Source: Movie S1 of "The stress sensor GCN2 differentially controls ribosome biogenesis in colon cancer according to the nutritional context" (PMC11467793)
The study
The authors use human colon adenocarcinoma cell lines and patient-derived tumour cells, grown flat or as 3D spheroids, and test what the amino acid sensor GCN2 does in ribosome production, growth and survival, with plentiful or scarce nutrients.

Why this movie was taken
It belongs to the part testing a GCN2 inhibitor (GCN2i) together with oxaliplatin, a chemotherapy that represses RNA polymerase I. HCT116 spheroids are live-imaged in four labelled panels: DMSO vehicle (top left), GCN2i (top right), oxaliplatin, Oxa (bottom left), and both drugs, GCN2i+Oxa (bottom right). Propidium iodide, a dye taken up by dead cells, reports cell death; it is presumably the red signal, over a grey transmitted-light image. The treatment time course is 120 h; the frame interval and scale are not given, no clock is visible in the frames supplied, and the first frame shows only labels on black.

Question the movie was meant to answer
How do spheroid size, structure and cell death, including where and when death occurs, compare over time among the four treatments?

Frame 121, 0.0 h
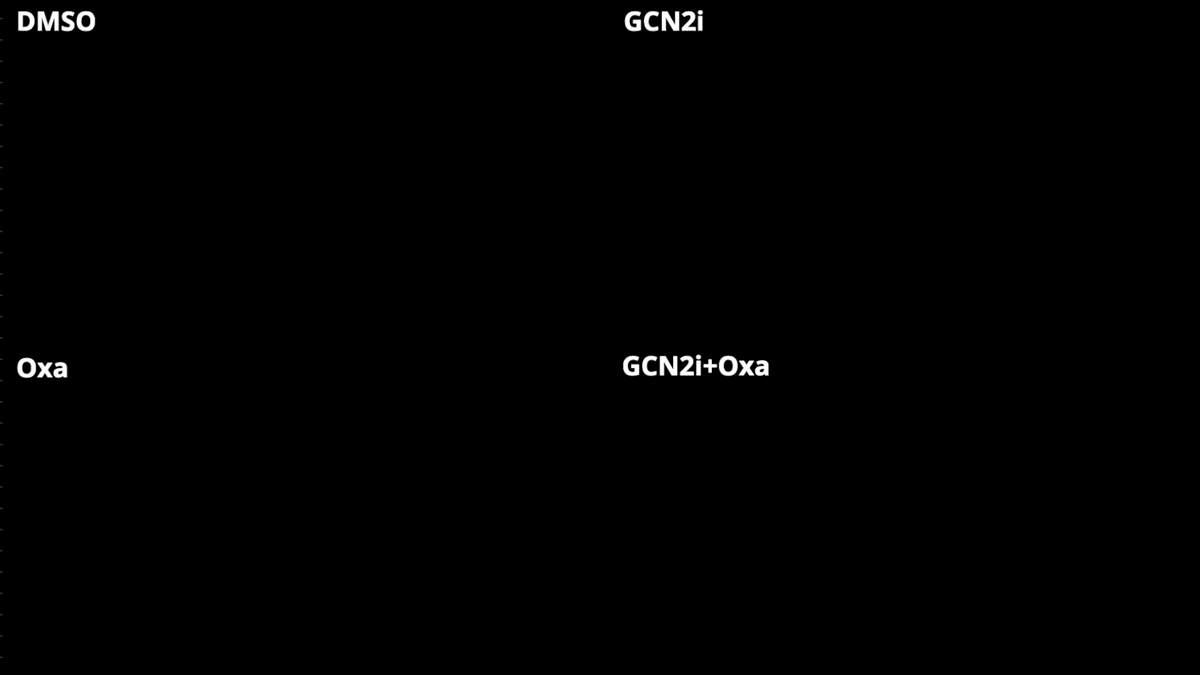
HCT116 colon cancer cells adhere to one another and build a spheroid, in which outer cells meet fresh medium and drug first while inner cells, in other spheroids of sufficient size, run short of oxygen and nutrients and may die. Growth depends on ribosomes: RNA polymerase I transcribes ribosomal RNA in the nucleolus, and this output must match the amino acid supply. GCN2 senses that supply; uncharged tRNAs and stalled ribosomes activate it, it phosphorylates eIF2α, general translation slows, and ATF4 switches on amino acid synthesis and uptake. Oxaliplatin forms platinum adducts on DNA and represses RNA polymerase I, causing nucleolar stress, which in HCT116 can stabilise their wild-type p53. The experiment asks whether cells deprived of both GCN2 signalling and normal ribosome production die more, or differently, than cells facing either drug alone. Propidium iodide enters only cells whose plasma membrane has failed and binds their nucleic acids, so it reports late death, not its trigger.

No spheroid is visible yet: this frame carries only the four treatment labels on black. It therefore says nothing about starting size, compactness or baseline death, and the missing propidium iodide signal cannot be read as viability. The first images of cells must supply that baseline.

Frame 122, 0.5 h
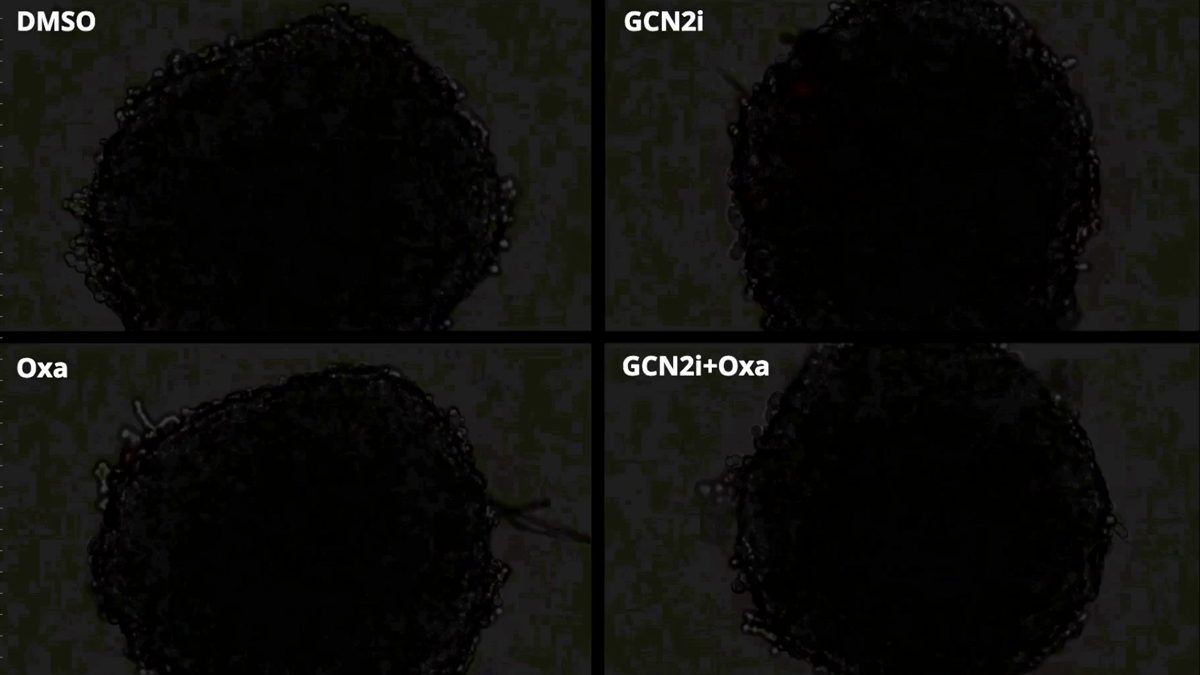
In all four wells the HCT116 cells have already built a compact, multilayered spheroid before any drug effect could plausibly show. Cell-cell adhesion, probably E-cadherin-based, holds them so tightly that the mass blocks transmitted light, and only at the rim can individual rounded cells be made out, some loosely attached and jutting into the medium. The spheroids are not perfectly matched: the two that will carry the inhibitor are roughly 10% narrower than DMSO and Oxa, and all are cropped, so each is best compared with its own starting width.

Propidium iodide marks at most a faint spot near the margin of the GCN2i spheroid and another at the edge of the Oxa spheroid. These may be a few cells that died during assembly or handling, since platinum damage and a blocked amino acid response usually take many hours to kill. The GCN2i spot, however, lies beside a needle and a small opaque body, so stained precipitate is also possible. The picture is still very dim, apparently fading in, so weak death signal, especially in the dense core, cannot be excluded.

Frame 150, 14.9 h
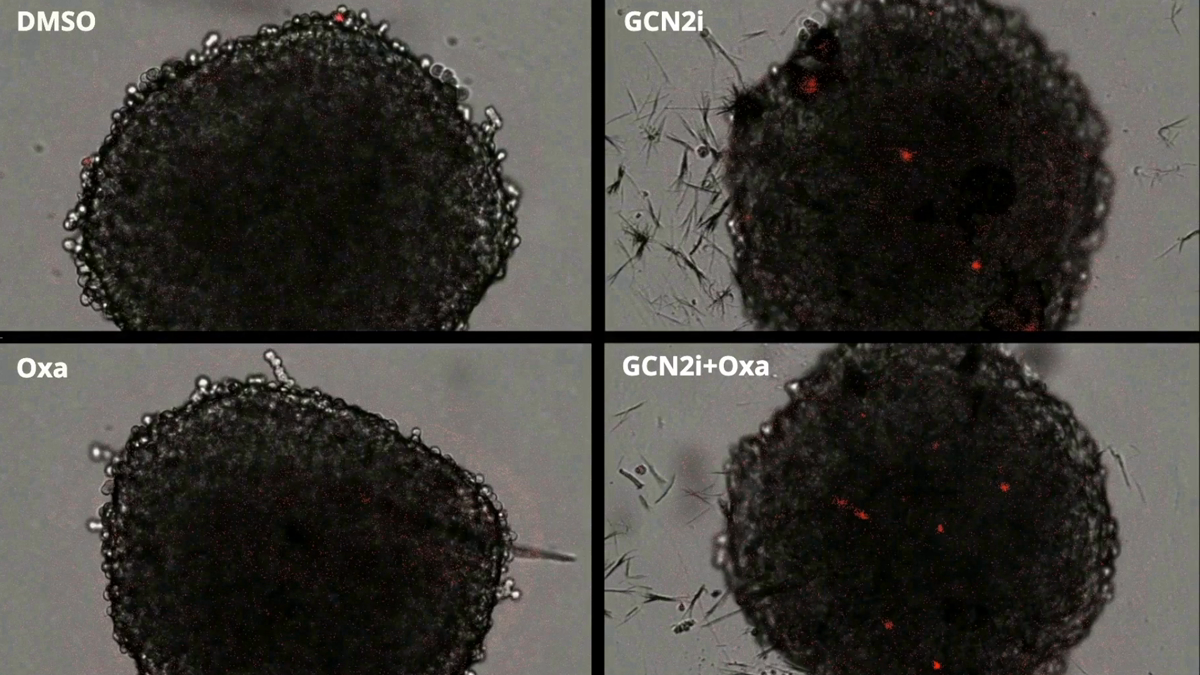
Scattered dye-positive spots now appear mainly where GCN2 is inhibited: propidium iodide marks a few discrete spots within the outlines of the GCN2i and GCN2i+Oxa spheroids, while DMSO cells show only tiny spots at the rim and Oxa cells just a faint, diffuse signal. Most cells still exclude the dye, and all four spheroids remain compact, so neither drug has yet dismantled cell-cell adhesion. One possibility is that cells unable to buffer amino acid shortage through GCN2 fail first, but so few spots do not establish synergy, and a flat view cannot separate core from surface.

Needle-like bundles now surround both inhibitor-treated spheroids, and several round, opaque bodies overlie the GCN2i spheroid, the largest near its middle. Both are probably precipitated GCN2i rather than cells; this would make the dissolved dose uncertain. The brightest GCN2i spot lies beside one of these bodies and another body carries a diffuse signal, so precipitate may take up dye and not every spot is a dead cell. These changes arrive in one jump and then stay essentially frozen, so the movie probably holds sparse time points and gives no death rate here.

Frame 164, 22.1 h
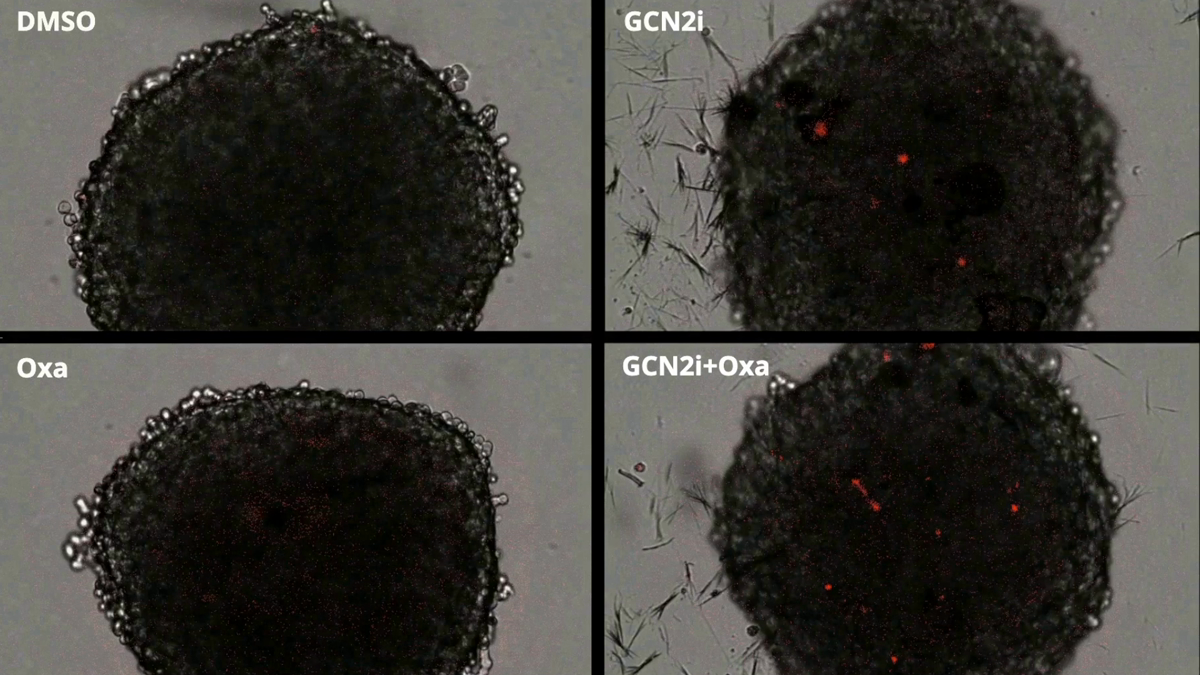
Death stays limited in every treatment, and the HCT116 spheroids keep their adhesion and bulk. In the two inhibitor-treated wells, propidium iodide still marks only a few discrete spots, several in nearly the same arrangement as before. Cells that lost membrane integrity therefore probably remain lodged in the tissue rather than being shed, with no new wave of death. Two neighbouring spots under GCN2i+Oxa now join in a short streak, perhaps adjacent dying cells or dye along a crystal; the combination does not yet clearly exceed GCN2i alone.

The Oxa spheroid has a flatter top and a cluster of rounded, dye-excluding cells bulging from one side. Rotation could explain this, since the fibre on it is also gone. Its faint speckle extends into the medium, so it is weak evidence for death. Platinum-damaged cells may be arrested while still membrane-intact, but this movie cannot show that. Everything changed in one step and then held, supporting sparse sampling.

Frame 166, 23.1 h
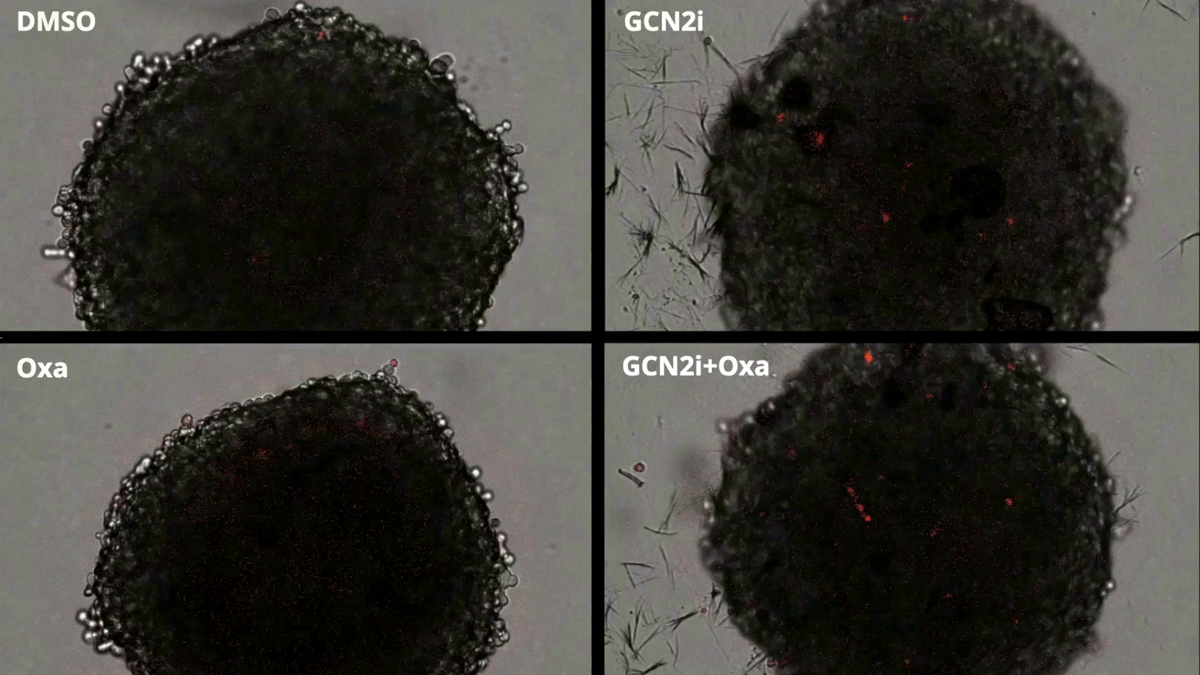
Death remains sparse, but the Oxa spheroid now shows it in recognisable cells: two rounded cells projecting from its rim carry propidium iodide, so their membranes have failed. They sit at the surface, perhaps being extruded, while their neighbours exclude the dye. Drug exposure is greatest there, but DMSO cells also round up and protrude from their rim, mostly without dye, so loosening alone is not an oxaliplatin effect. The Oxa outline is now lopsided, which could reflect rotation or uneven cell loss; the tissue is still cohesive.

In the inhibitor-treated spheroids, the dead-cell spots fade, move or reappear elsewhere without clearly increasing. The paired streak under GCN2i+Oxa persists, and a spot near its upper margin is brighter. My earlier inference that dead cells mostly stay lodged was therefore too strong: some remain, while others may be lost, degraded or carried out of focus. No synergy is evident yet, and the opaque core could hide deeper death.

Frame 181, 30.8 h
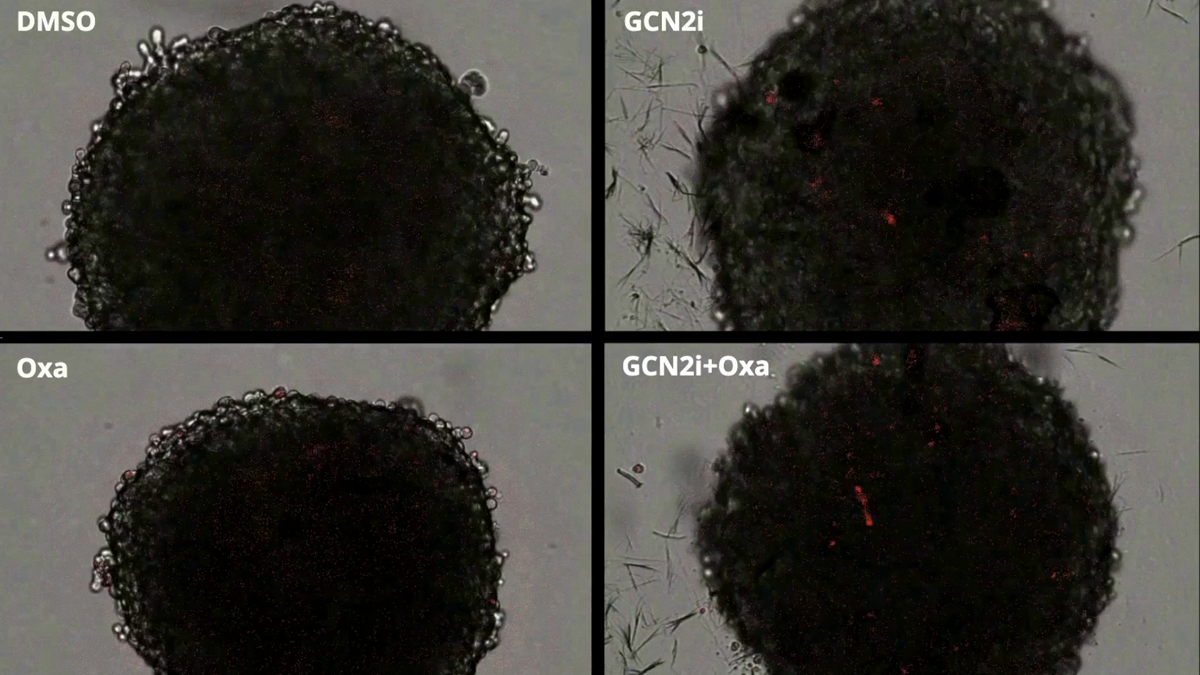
The treatments are beginning to diverge in growth. GCN2i cells have built the fastest-expanding spheroid, about 20% wider than at the start, while GCN2i+Oxa and DMSO have each gained about 10%. The Oxa spheroid has not grown at all: it is rounder, slightly narrower and lower at its top. Fewer divisions, surface shedding or compaction under platinum could each explain this, although rotation or tilt could contribute, and only part of each spheroid is in view. Growth under GCN2i shows that losing this brake on translation, if the drug hits its target, does not by itself stop the cells dividing. The lopsided Oxa bulge is gone, so it was not a lasting one-sided loss. Several rounded cells scattered around the Oxa rim now carry propidium iodide, extending the surface death seen earlier, while nearly all DMSO rim cells still exclude it.

The GCN2i spheroid stays cohesive, with a shifted handful of spots. GCN2i+Oxa shows no surge in death; small rounded bodies gather at its lower margin, possibly loosened cells. Its former paired spots now form a straight rod, which favours dye or fluorescence on a crystal over two dying cells, so that signal should not be counted as synergy.

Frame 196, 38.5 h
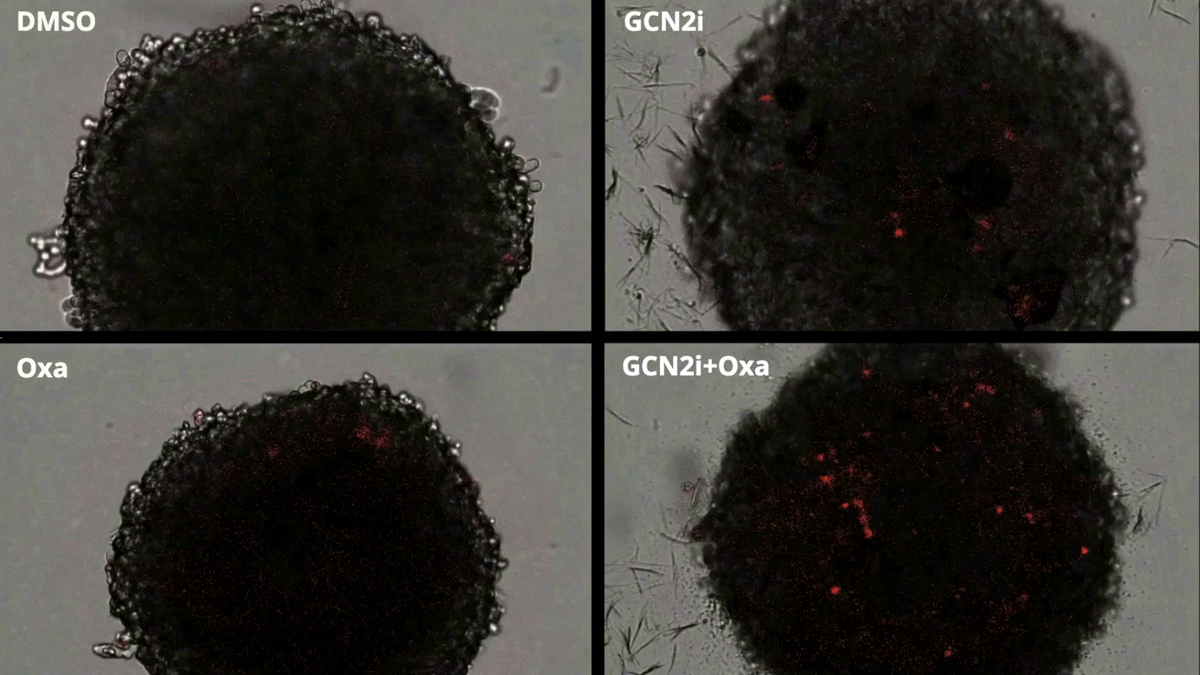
Cell death now rises most clearly where both stresses meet. In the GCN2i+Oxa spheroid many discrete propidium iodide spots are scattered across the mass, well beyond the few seen before and more than under either drug alone. Fine particles also surround its rim; they are probably fragments of dying cells, since GCN2i alone shows no such halo, though fresh precipitate is possible. The width is almost unchanged, so cells are losing membrane integrity before the tissue falls apart. This fits cells with damaged DNA and impaired ribosome production faring worse without GCN2's adaptive response, but one spheroid cannot separate synergy from addition.

Oxa cells now show a dye-positive patch just beneath the rim, so death is no longer confined to the surface. GCN2i adds only a few spots, and DMSO cells still mostly exclude dye even where a new cluster protrudes. The suspected crystal has become a beaded row, so dead cells are again plausible there. The rise came in a single step, leaving its onset unresolved.

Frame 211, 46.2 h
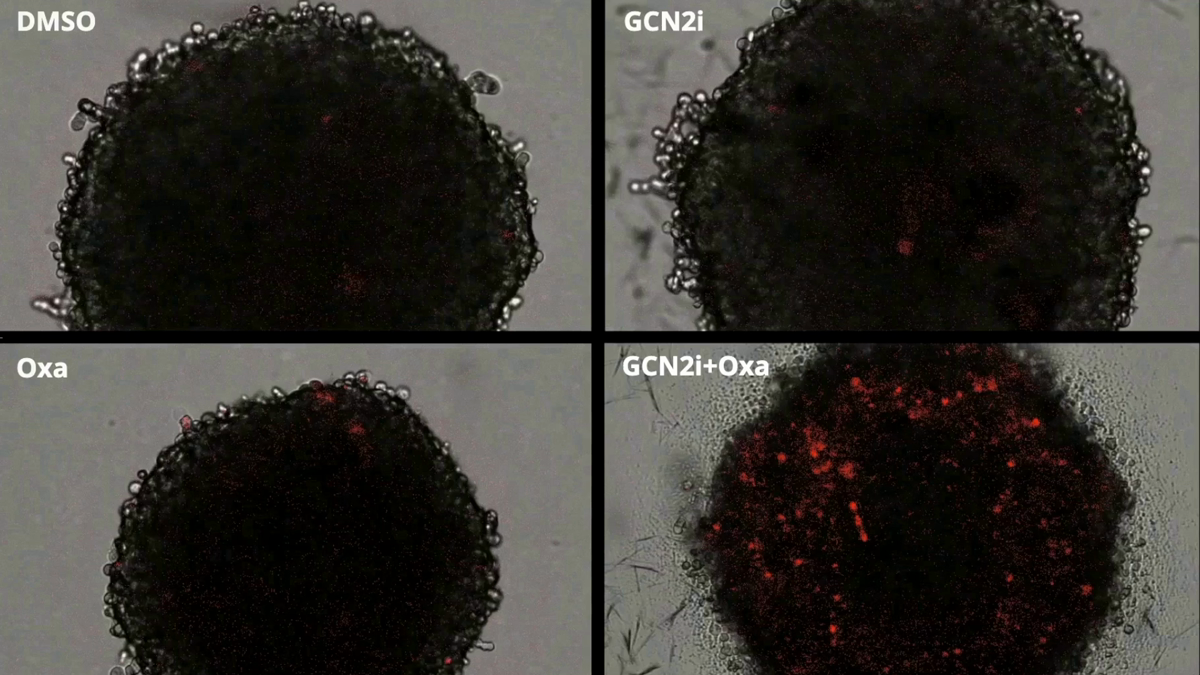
Death in the GCN2i+Oxa spheroid now becomes widespread and clearly exceeds that under either drug alone. Propidium iodide marks dense clusters of cells across a broad outer zone, while the centre stays largely dark. Outer cells probably received the most drug, and they may also have been the most actively dividing. The dark centre may hold surviving cells, but poor dye entry or light loss through the opaque core would look the same.

Around this spheroid the halo has thickened into many small round bodies, and its rim lacks the crisp, rounded cells seen elsewhere. Surface cells are probably breaking into apoptotic fragments. GCN2i alone has crystals but no such halo, which weakens precipitate as the explanation. Overall width has barely changed, so dead tissue still holds together.

Oxa cells add only a few dye-positive patches near the rim, and DMSO cells a few faint spots. GCN2i rim cells protrude yet exclude dye; the fainter spots there probably reflect a focus shift, not recovery. The change again arrives in one step, so its speed is unknown.

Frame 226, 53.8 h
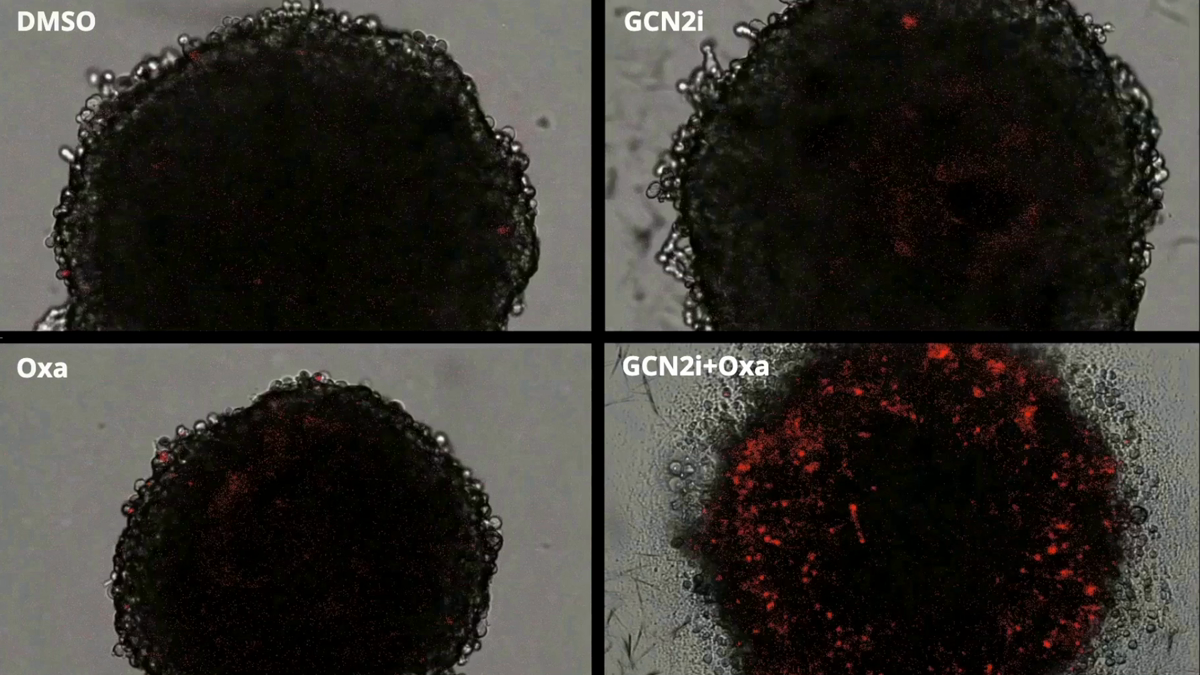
The GCN2i+Oxa spheroid is now losing its outer tissue as well as accumulating dead cells within it. Propidium iodide clusters have become denser and form a clearer ring around a still-dark centre, while the surrounding halo spreads further and now includes cell-sized round bodies among the fine particles. Dying cells are therefore probably detaching whole as well as breaking up, as death proteases cut adhesion and cytoskeletal proteins in other epithelial cells. Most halo bodies carry no visible dye: they may be apoptotic bodies with sealed membranes, debris with little nucleic acid, or detached living cells. The dense mass has not narrowed, so shedding has not yet visibly consumed it.

Either stress alone remains tolerable to most cells. Oxa cells show a few dye-positive rim cells and a faint inner patch on one side, in a cohesive spheroid that has shrunk by about 7% in width since the start; this is more than slowed growth and implies net cell loss or tighter packing. GCN2i cells add one bright spot near the top and a first faint, broad dye haze around the largest overlying opaque body. Their rim stays intact, and their spheroid, which began narrower, is now slightly wider than DMSO.

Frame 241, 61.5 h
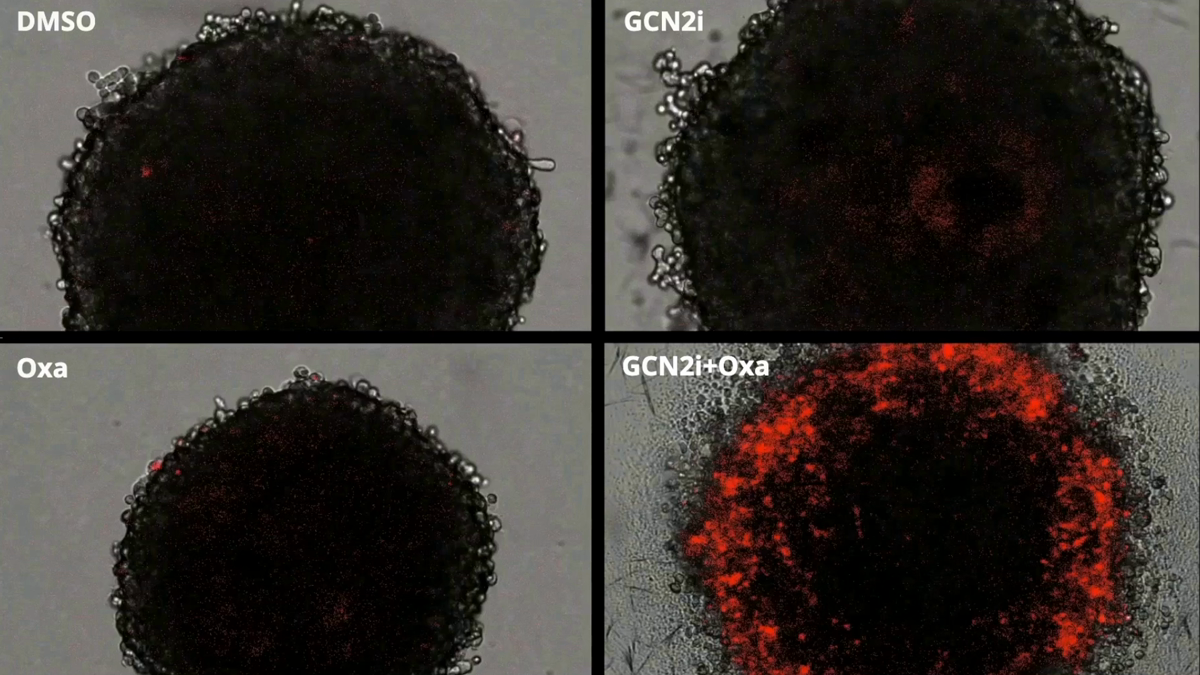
Loss of membrane integrity in the GCN2i+Oxa spheroid has gone from scattered clusters to a nearly continuous shell of dead cells. Propidium iodide now fills much of the outer zone, covering about three times the area it did before, and reaches margins that excluded it, including a projecting tuft at one side. Apoptotic cells there may be progressing to secondary necrosis, since no phagocytes clear them in this culture. The mass keeps its width and its halo. Inner spots and the rod have faded, widening the dark centre; dead cells do not recover, so a focus shift or greater light loss is likely, and core survival remains unproven.

GCN2i cells keep an intact, protruding rim, while the faint dye haze within their spheroid strengthens; it may be deep death blurred by overlying tissue. The dark patch inside this haze is not a region of surviving or emptied tissue: it is the opaque body present in the same place since early in treatment, which simply blocks the signal. Oxa cells remain cohesive in a still smaller spheroid with few dead rim cells, and DMSO shows little death. The shell appeared in one step, so its speed is unknown.

